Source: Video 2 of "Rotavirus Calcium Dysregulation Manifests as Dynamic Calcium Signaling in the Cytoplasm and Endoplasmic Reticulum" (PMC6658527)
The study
The authors make cell lines and human intestinal enteroids that stably express genetically encoded calcium indicators, infect them with rotavirus, and use long time-lapse imaging to follow calcium in single cells during infection.

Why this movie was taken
It is part of the comparison of infectious doses. Confluent MA104 cells (African green monkey kidney) express the cytosolic calcium sensor GCaMP5G (green, brighter when calcium rises). Four labelled panels: Mock (top left), and rotavirus strain SA114F at MOI 10 (top right), MOI 1 (bottom left) and MOI 0.1 (bottom right). MOI is the multiplicity of infection. Live widefield imaging ran from 6 to 7 h post-infection at 1 image per min; the printed clock (0 to 60 min) counts from the start of acquisition, not from infection. Cells were then fixed and stained for rotavirus antigen (red) and nuclei (DAPI, blue); these still images are superimposed on the movie, so only green is live. Scale bars 50 µm.

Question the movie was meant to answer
What does cytosolic calcium do in the cells over this hour, and does it differ between mock and the three virus doses, or between antigen-positive and antigen-negative cells?

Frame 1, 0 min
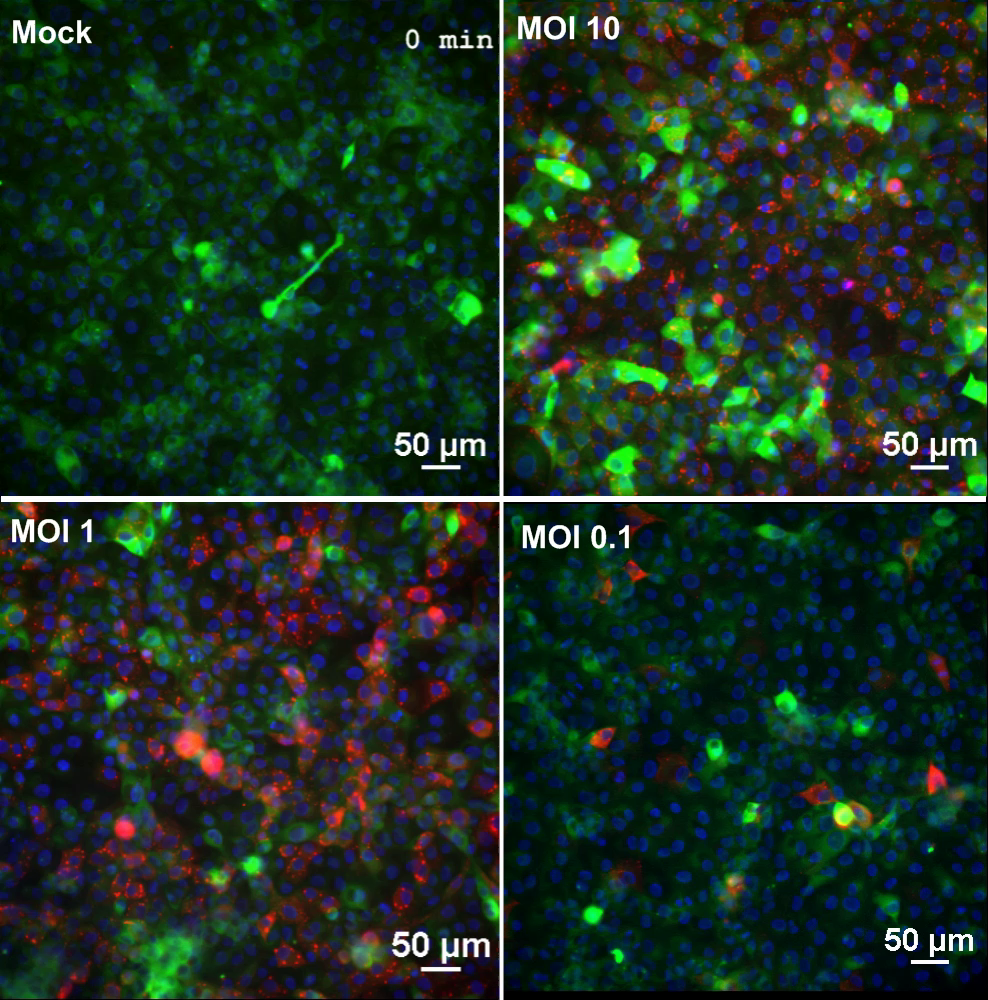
MA104 cells, a kidney epithelial line that rotavirus infects readily, normally keep cytosolic calcium near 100 nM by pumping it into the ER and out across the plasma membrane. Other work shows that the rotavirus protein NSP4 forms a calcium-conducting channel in the ER membrane; the leak empties the store and opens store-operated entry from outside. GCaMP5G will show whether cytosolic calcium then rises steadily or in repeated pulses, and in which cells.

At 6 h post-infection, most mock cells sit at a low, even GCaMP5G signal, with a few bright exceptions. The MOI 10 monolayer holds many more bright cells, singly and in clusters, consistent with calcium already being raised; MOI 1 and 0.1 have fewer. One frame cannot separate high calcium from high sensor expression, and the bright mock cells show why that matters.

Antigen, stained after the hour, is widespread at MOI 10 and 1, often as cytoplasmic puncta that are probably viroplasms, the viral replication sites. At MOI 0.1 it marks scattered cells, as expected when most escape the inoculum. Many antigen-positive cells are dim now and some bright ones lack obvious antigen, so infection and momentary calcium do not match one to one.

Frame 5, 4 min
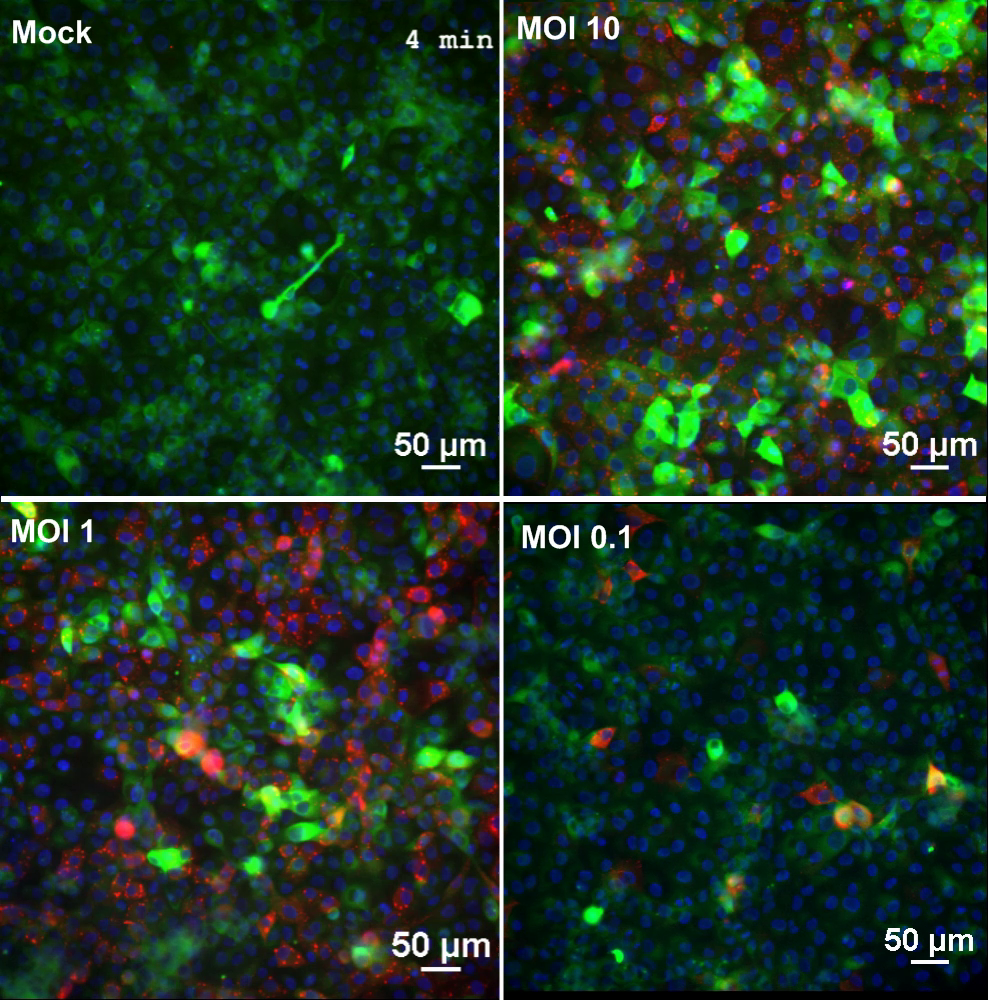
Infected monolayers are releasing calcium in brief pulses rather than drifting upward. At MOI 10 the set of bright cells changes almost every minute, many cells rising and returning toward baseline within a minute or two. NSP4 leak and store-operated entry probably supply this calcium, and pumps (SERCA, PMCA) clear it.

The pulses often involve groups of adjoining cells: a large patch at MOI 10 lights up by 1 min and has mostly faded by 2 min, while MOI 1 is nearly quiet at 3 min and has several active groups at 4 min. Such grouping suggests cell-to-cell signalling, by released nucleotide or gap junctions, but one image per minute cannot show where a pulse begins.

At MOI 0.1 activity is sparse: one antigen-positive cell dims after 0 min, and another brightens at 4 min. Mock cells do not change, so their steady bright cells probably express more sensor or hold sustained high calcium. Pulsing also partly explains why antigen and momentary brightness mismatched.

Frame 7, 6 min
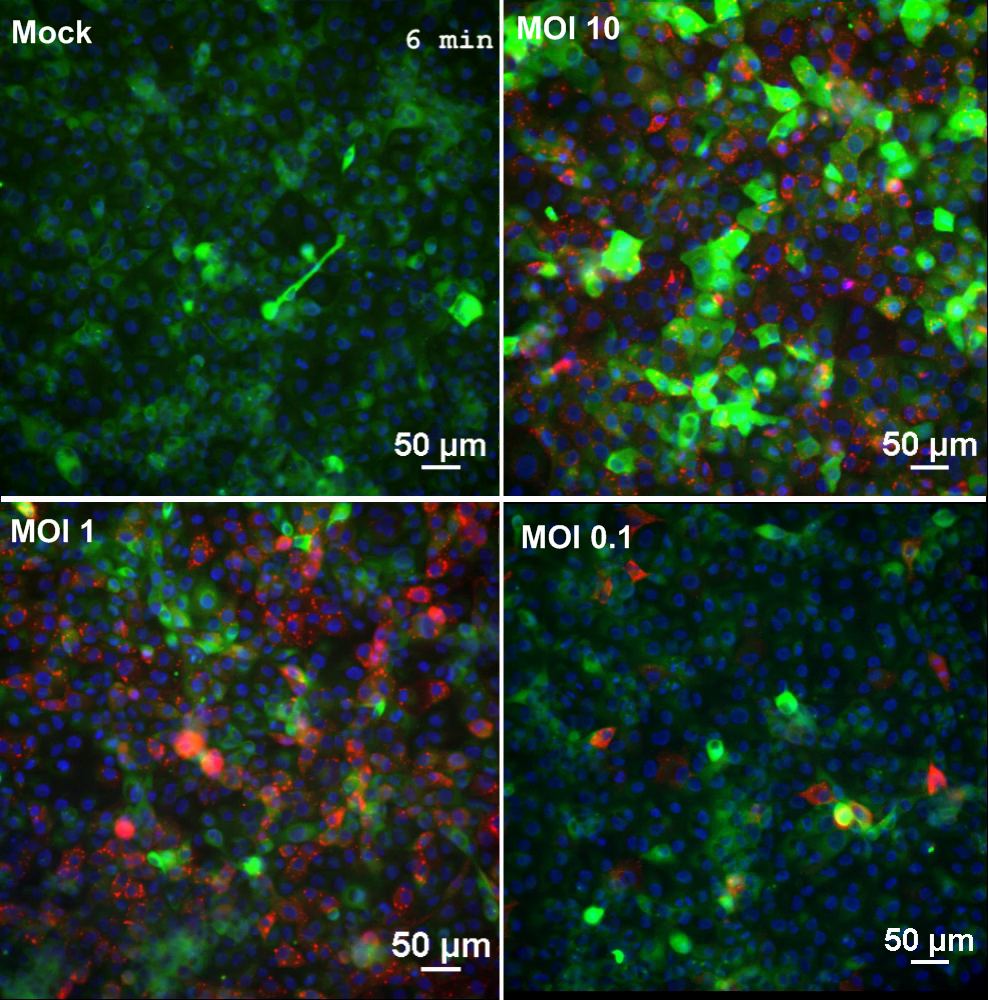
Infected cells are firing repeated, separate calcium transients, and at least one appears able to fire again within two minutes. At MOI 10, a cell bright at 4 min is dim at 5 min and bright again at 6 min, now with adjoining cells. Such recovery suggests rapid clearance and a renewed calcium supply, probably from NSP4-driven leak and entry. In the lower cluster, activity shifts among neighbours, consistent with local signalling or with independent firing.

At MOI 1, the central group is quiet by 5 min while an upper-left group peaks and then fades, so different groups fire out of step.

At MOI 0.1, the antigen-positive cell that brightened at 4 min is dim by 5 min, whereas one of an antigen-positive pair keeps rising through 6 min. A patch of mostly antigen-negative cells also brightens weakly at 6 min, possibly responding to a signal from an infected neighbour. Mock cells remain unchanged.

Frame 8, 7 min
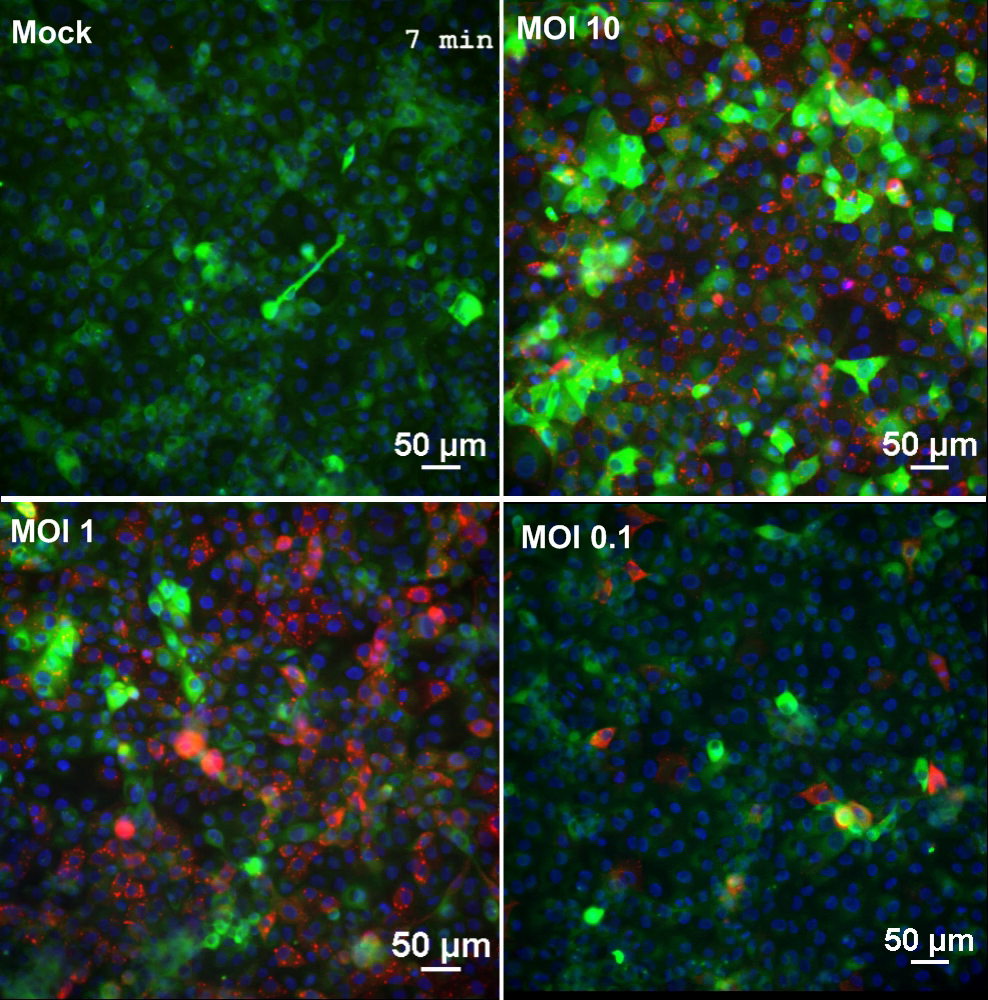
Groups of infected cells are clearing calcium together within a minute while separate groups begin to fire. At MOI 10 the central cells and nearly the whole lower cluster return close to baseline, and new groups rise at the upper left, lower left and upper right. Such joint rise and fall among neighbours favours a shared local signal over independent firing, though it does not prove one. A few cells stay bright throughout, as in mock, and may be high expressors.

At MOI 1, several groups toward the upper left brighten, and a weaker group rises near the bottom.

At MOI 0.1, a cell without obvious antigen brightens directly beside a strongly antigen-positive one, which itself barely changes. In the antigen-positive pair, the raised cell fades slightly and its partner stays at baseline, while adjoining cells with little antigen brighten. Both fit signalling from infected cells to neighbours, perhaps by released ATP or ADP, but early infection below antigen detection could also explain them. Mock cells remain steady.

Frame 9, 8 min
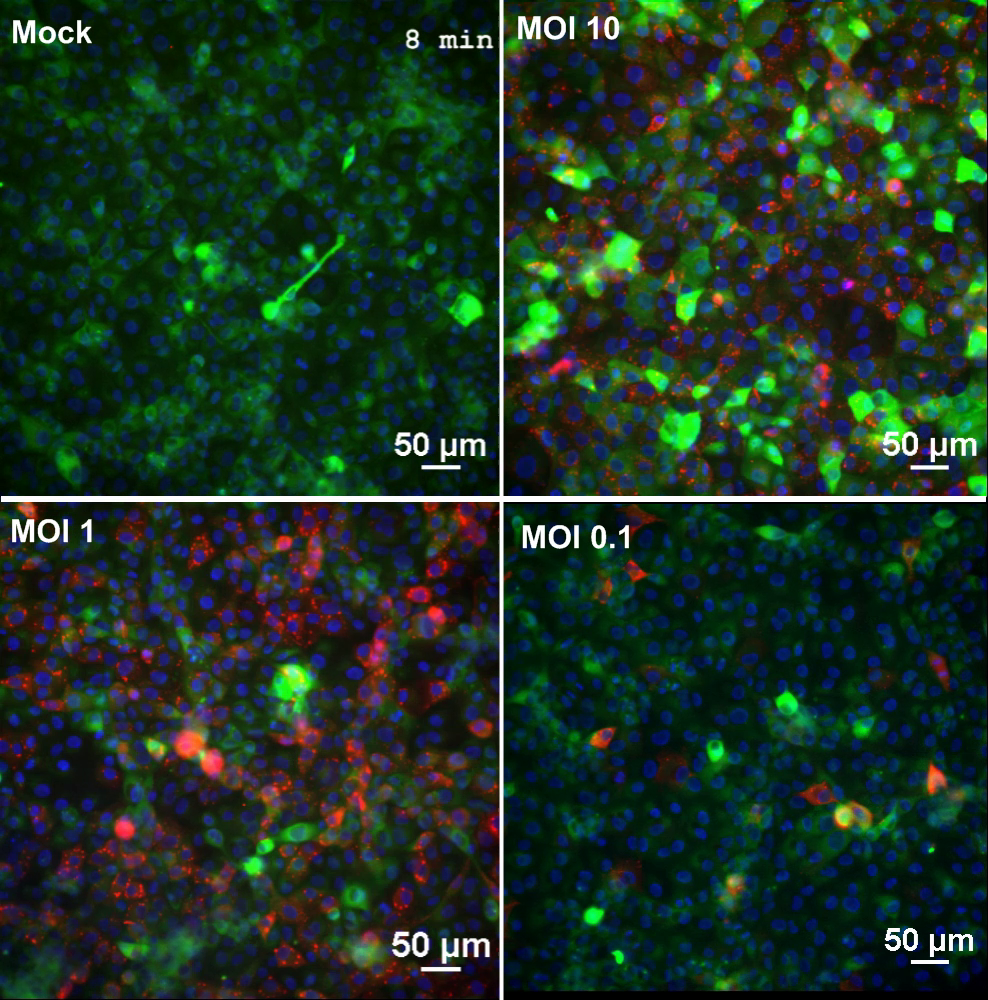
Infected monolayers keep handing activity from one set of cells to another, so calcium pulses continue while individual cells reset. At MOI 10, the large upper-left and upper-right groups and the lower-left cluster mostly fade within a minute, and different groups rise in the lower half. One angular cell returns to baseline just as cells directly below it brighten. That order fits a signal passing between neighbours, although their pulses could also be independent.

At MOI 1, the upper-left groups and the weaker bottom group clear, and a compact group near the centre with some antigen fires strongly instead.

At MOI 0.1, the cell beside the strongly antigen-positive one is already dim, and only now does the antigen-positive cell itself rise. The neighbour was thus seen to fire first, so the signal may have travelled toward the infected cell, unless an earlier infected-cell pulse fell between images. One cell of the antigen-positive pair stays elevated, its partner does not, and their neighbours fade. Perhaps viral leak prolongs calcium in some infected cells while neighbours respond only briefly, but this is few cells. Another cell without obvious antigen brightens modestly nearby. Mock cells remain steady.

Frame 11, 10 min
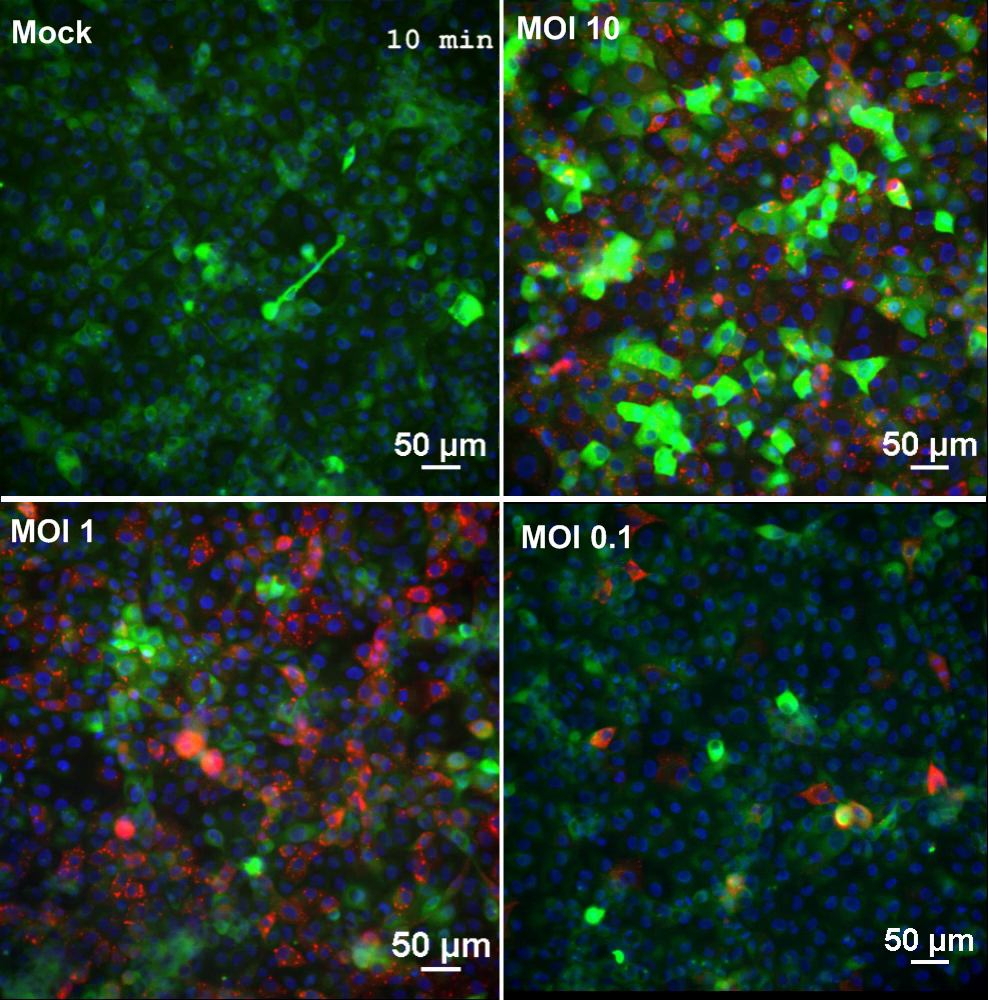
Infected cells are refilling their calcium supply fast enough to fire again within two minutes. At MOI 10, two sites, a large cell at the left and the lower-left cluster, are bright at 8 min, much dimmer at 9 and bright again at 10, now with adjoining cells. Right of centre, a few cells fire at 9 min and some fade as a chain of neighbours lights up by 10, as expected if a signal spreads outward, though one image per minute cannot show the path.

At MOI 1, the compact central group clears by 9 min. Two rounded, strongly antigen-positive cells pulse at 9 and are dim by 10, so heavily infected cells themselves make brief transients. The upper-left group fires and widens.

At MOI 0.1, several cells with little antigen flash at 9 min, some beside antigen-positive ones, and fade by 10. One cell of the antigen-positive pair peaks yet stays raised, modestly supporting longer elevation in infected cells. Mock remains steady.

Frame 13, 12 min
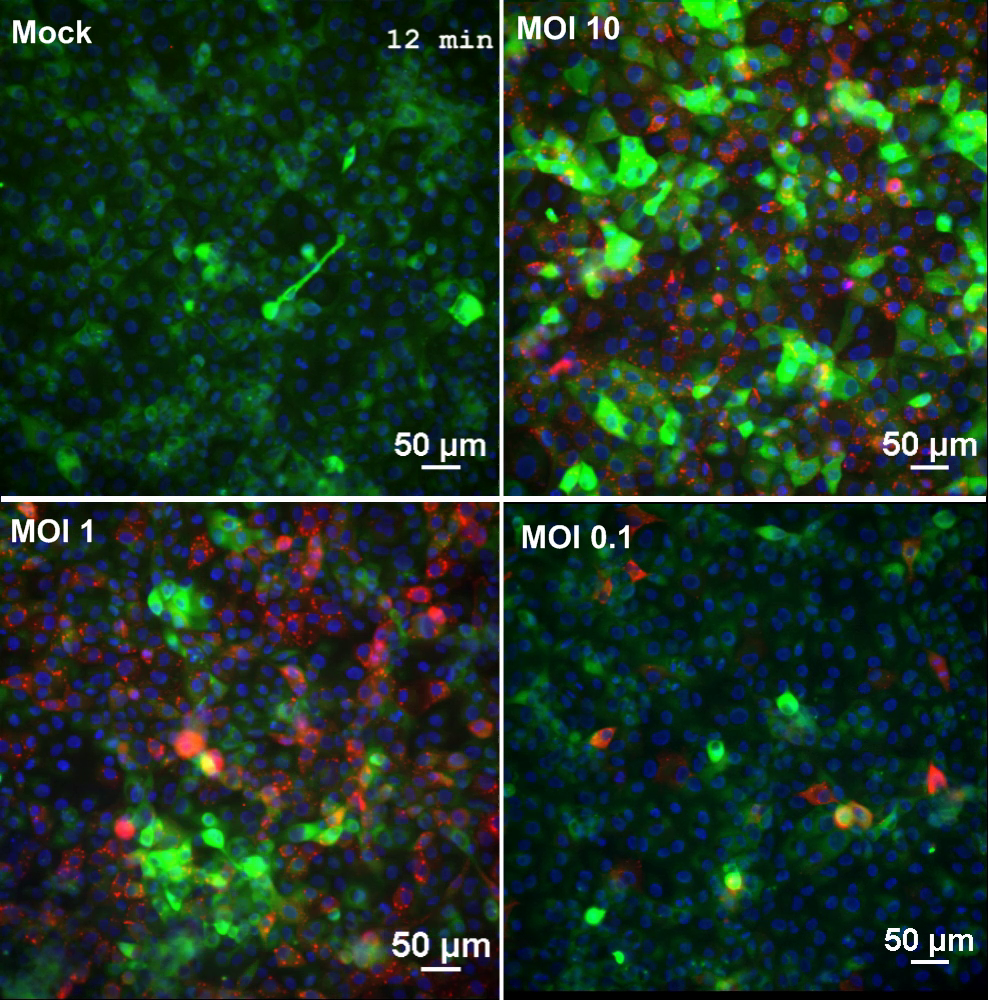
Infected cells can recruit many neighbours at once, even below the top dose. At MOI 1, a group of more than a dozen cells below the rounded antigen-positive cells fires by 12 min. The brightest cell among them has been bright in every image since 0 min, so it is a high sensor expressor or holds sustained calcium, and does not reveal where the burst began. Many responders show little antigen, so they may be uninfected or early in infection. Toward the upper left, activity shifts among adjacent groups each minute, and one rounded antigen-positive cell pulses.

At MOI 10, the lower-left cluster and the chain right of centre clear by 11 min. Some lower-left cells then fire again at 12, while large groups rise toward the upper left and lower right of centre.

At MOI 0.1, the brighter cell of the antigen-positive pair falls markedly, so its elevation was prolonged but reversible, suggesting its clearance pumps still work. Another antigen-positive cell fires at 12. Mock stays steady.

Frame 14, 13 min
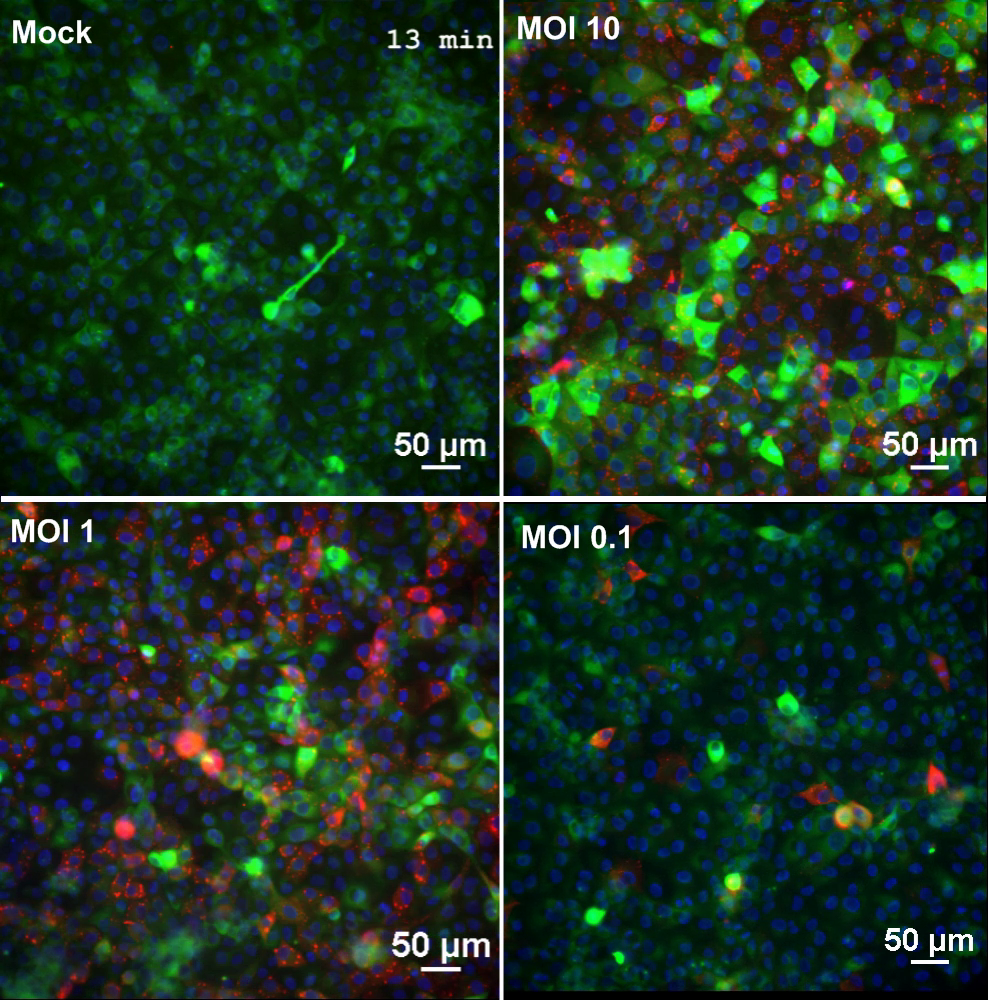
Recruited neighbours are clearing their calcium quickly, so even a response of more than a dozen cells is transient. At MOI 1, the large group below the rounded antigen-positive cells falls close to baseline within a minute, probably through SERCA and PMCA. Two of its cells stay bright: one joined the burst and has not yet cleared, while the other has been bright since 0 min, through high sensor expression or sustained calcium. A compact group near the centre fires, and a broad area to its lower right rises weakly. The upper-left group and the rounded antigen-positive cell both dim.

At MOI 10, most of the upper-left group resets while a chain of adjoining cells fires in the middle, as local signalling could produce. The bright cluster at the left remains high, so some elevations outlast a minute. A strongly antigen-positive cell toward the upper right rises sharply, linking this transient directly to an infected cell.

At MOI 0.1, the antigen-positive cell that fired at 12 min stays raised, with little other change. Mock remains steady.

